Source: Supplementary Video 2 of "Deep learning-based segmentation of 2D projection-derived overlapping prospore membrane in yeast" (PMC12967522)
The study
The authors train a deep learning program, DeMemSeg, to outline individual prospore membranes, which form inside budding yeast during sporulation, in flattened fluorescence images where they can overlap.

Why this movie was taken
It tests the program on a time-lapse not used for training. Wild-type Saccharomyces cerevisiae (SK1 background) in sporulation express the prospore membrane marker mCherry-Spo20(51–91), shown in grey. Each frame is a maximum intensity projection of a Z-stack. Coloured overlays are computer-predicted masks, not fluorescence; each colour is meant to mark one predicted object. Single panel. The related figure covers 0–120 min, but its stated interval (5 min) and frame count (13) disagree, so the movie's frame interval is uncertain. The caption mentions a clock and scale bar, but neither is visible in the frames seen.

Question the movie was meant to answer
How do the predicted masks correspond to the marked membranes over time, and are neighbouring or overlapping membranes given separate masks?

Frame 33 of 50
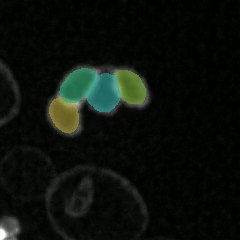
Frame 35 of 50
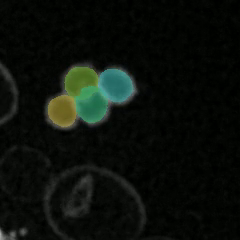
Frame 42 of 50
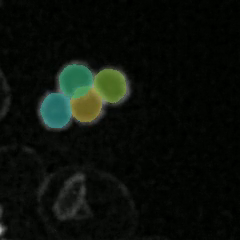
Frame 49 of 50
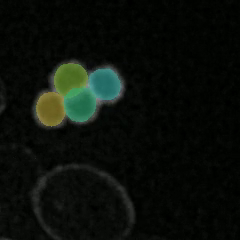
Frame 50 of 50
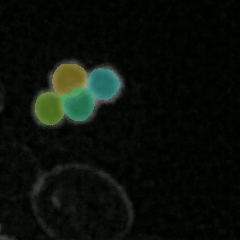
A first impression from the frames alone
Assembled prospore membranes lose their label while the plasma membrane regains it. In the frames, the lower cell has clear hollow loops at frames 40-43, a compact ring at frame 44, a patchy ring at frames 45-47, and almost nothing by frame 49. Over the same frames its rim brightens clearly, while the rims of the small and left neighbours do not. From established knowledge, the probe reports acidic lipid, mainly phosphatidic acid. Inference: probe goes back to the plasma membrane either because an abortive prospore membrane is broken down, or because its phosphatidic acid is converted while the membrane remains. Late dismantling of a set in a wild-type cell, next to a cell that succeeds, is unusual and the background does not mention it. A focus change is the main alternative, since the cell is at the crop edge.

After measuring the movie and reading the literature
Failing spore membranes fade as cell surface brightens
In one yeast cell, beside one that forms four spore membranes normally, irregular internal membranes refilled with a lipid-binding label while the cell surface dimmed, then lost it over about half an hour while the surface returned to its earlier brightness.

What could not be tested comes first: this is one cell, in a projected movie, with one lipid-binding label and no nuclear or second membrane marker. The cause is untested, and frame-to-frame changes at the rim and inside are only weakly related (-0.27).

During sporulation, yeast builds new membranes around its meiotic nuclei. The Spo20 probe first marks the plasma membrane and then the prospore membranes. In the upper cell that switch is nearly complete: the rim falls from 33.5 to about 2 units and does not recover by frame 50, while four membranes stay bright.

The lower cell starts slightly earlier but keeps much of its plasma membrane label, and its internal membranes become irregular loops. How many it made is unknown, because a third of the cell was out of view at the start. From frames 35 to 42 the rim drops from about 30 to 17 while the loops brighten. Then the interior excess falls from 25,000 at frame 42 to 1,300 at 49, and the rim rises to 35. The observation is confirmed, amended: the gain is recovery from a dip, and no assembled set of four was seen.

Artefacts fit poorly. Outline and rim width are constant, all ten sectors with a rim in the field recover, and the signal around the upper spores is steady. The companion video is the same recording, so there is no repeat.

The slow mirror-image trends, with a projected total that varies far less than its parts, favour redistribution of the probe. Yet the interior falls before the rim recovers and the total dips by 19%, so some internal probe may be destroyed and replaced. Membrane collapse is suggested by the compact ring at frame 44, but a lipid change on intact membrane would look similar, as users of this probe have warned.

The source paper uses the movie to test segmentation. Its Fig. 4A matches frames 12 to 36, which implies about 5 min per frame and ends before the event; Figs 1 and 5 do not show it. The nearest paper opened, PMC4863634, films failed prospore membranes in mutants; the passages read do not describe fading with plasma-membrane recovery. What remains new is the time course in one wild-type cell. Return of a peripheral probe on losing its target may be what an expert expects. A transmembrane prospore marker such as Dtr1, a nuclear marker and full stacks from many cells would decide it.

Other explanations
1) Focus or depth change (about 7%). For: stack depth of the time-lapse is not stated; loops could leave the slab. Against: constant outline and rim width, flat small neighbour, steady signal around the upper spores. Loops leaving the slab would not brighten the rim; a tilt or shift of this cell alone cannot be excluded.
2) Display scaling, bleaching, compression (under 3%). Against: stable background, neighbours and spores, and two encodings agree.
3) Acidic lipid or pH change with membranes intact (about 25%; a sub-case of redistribution). For: the probe reads lipid, and earlier users warned a changed pattern may be lipid mislocalisation. Against: loops become a compact ring at frame 44 before fading, suggestive only.
4) Loops are nuclear envelope or vacuole (about 10%). For: a single ring at frame 44, about 1.7 x 2.4 um by the figure's scale bar. Against: continuity from the dots.
5) Internal probe is degraded and new probe goes to the plasma membrane (about 15%). For: the dip in total at frames 45-47 and the delay of the rim. Against: the rim regains most of its signal in about 10-15 min.
6) Ordinary maturation, where the outer prospore layer is degraded (about 5%). Against: no spheres are visible in this cell and the upper cell keeps its label for 16 frames after rounding.

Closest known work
All opened by keyword passages, not in full.
Nearest: PMC4863634. Same: time-lapse with a Spo20(51-91) probe, and prospore membranes that fail. Differs: spo73/spo71 mutants arrest as small round membranes; passages read do not report fading with plasma-membrane recovery. Its movies were not viewed and could contain it.
PMC6711709: low carbon gives two or three membranes in wild-type cells, and excluded material is cleared at vacuolar lysis. Differs: the clearance concerns nuclear pores and aggregates, not prospore membranes.
PMC10890087 (review): spore number control; ady3 cells make four membranes but fewer mature spores; ssp1 membranes collapse onto the nucleus. Differs: no probe return in passages read.
PMC8372973: GFP-Stt4 scored on prospore membrane, plasma membrane or both. Differs: not a time course of return.
PMC4659569: warns that a changed Spo20 pattern may be lipid mislocalisation.
PMC4245137: the probe binds several anionic lipids.
PMC7828665: outer prospore bilayer is degraded during spore wall formation.
What is left as new: the time course, in one wild-type cell, of late refilling and loss with plasma-membrane recovery.

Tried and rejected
Earlier cycle of return (frames 10-35): not claimed; the right-hand arc does not recover, the cell is partly out of view, and frames 18-35 give Spearman 0.01. 
Frame-by-frame coupling: not supported, -0.27 on differences and -0.31 for frames 35-42. 
Mass balance: projected totals are compatible with exchange but cannot prove it, and dip 19% at frame 46. 
Release to the cytosol: the area away from the loops changes only from 5.2 to 6.9 units and follows the rim (Spearman 0.59), so it may be the cell's upper and lower surfaces; no large release seen, small release not excluded. 
Small neighbour: correlates positively with the lower cell's interior over 36-50 (0.69); its values drift down as it leaves the field, opposite to the lower rim. 
Upper rim: the automatic fit failed after frame 16, so its position was carried by the lower cell's drift; amplified frames also show no rim. 
Ten literature searches of open text only; absence is weak evidence.

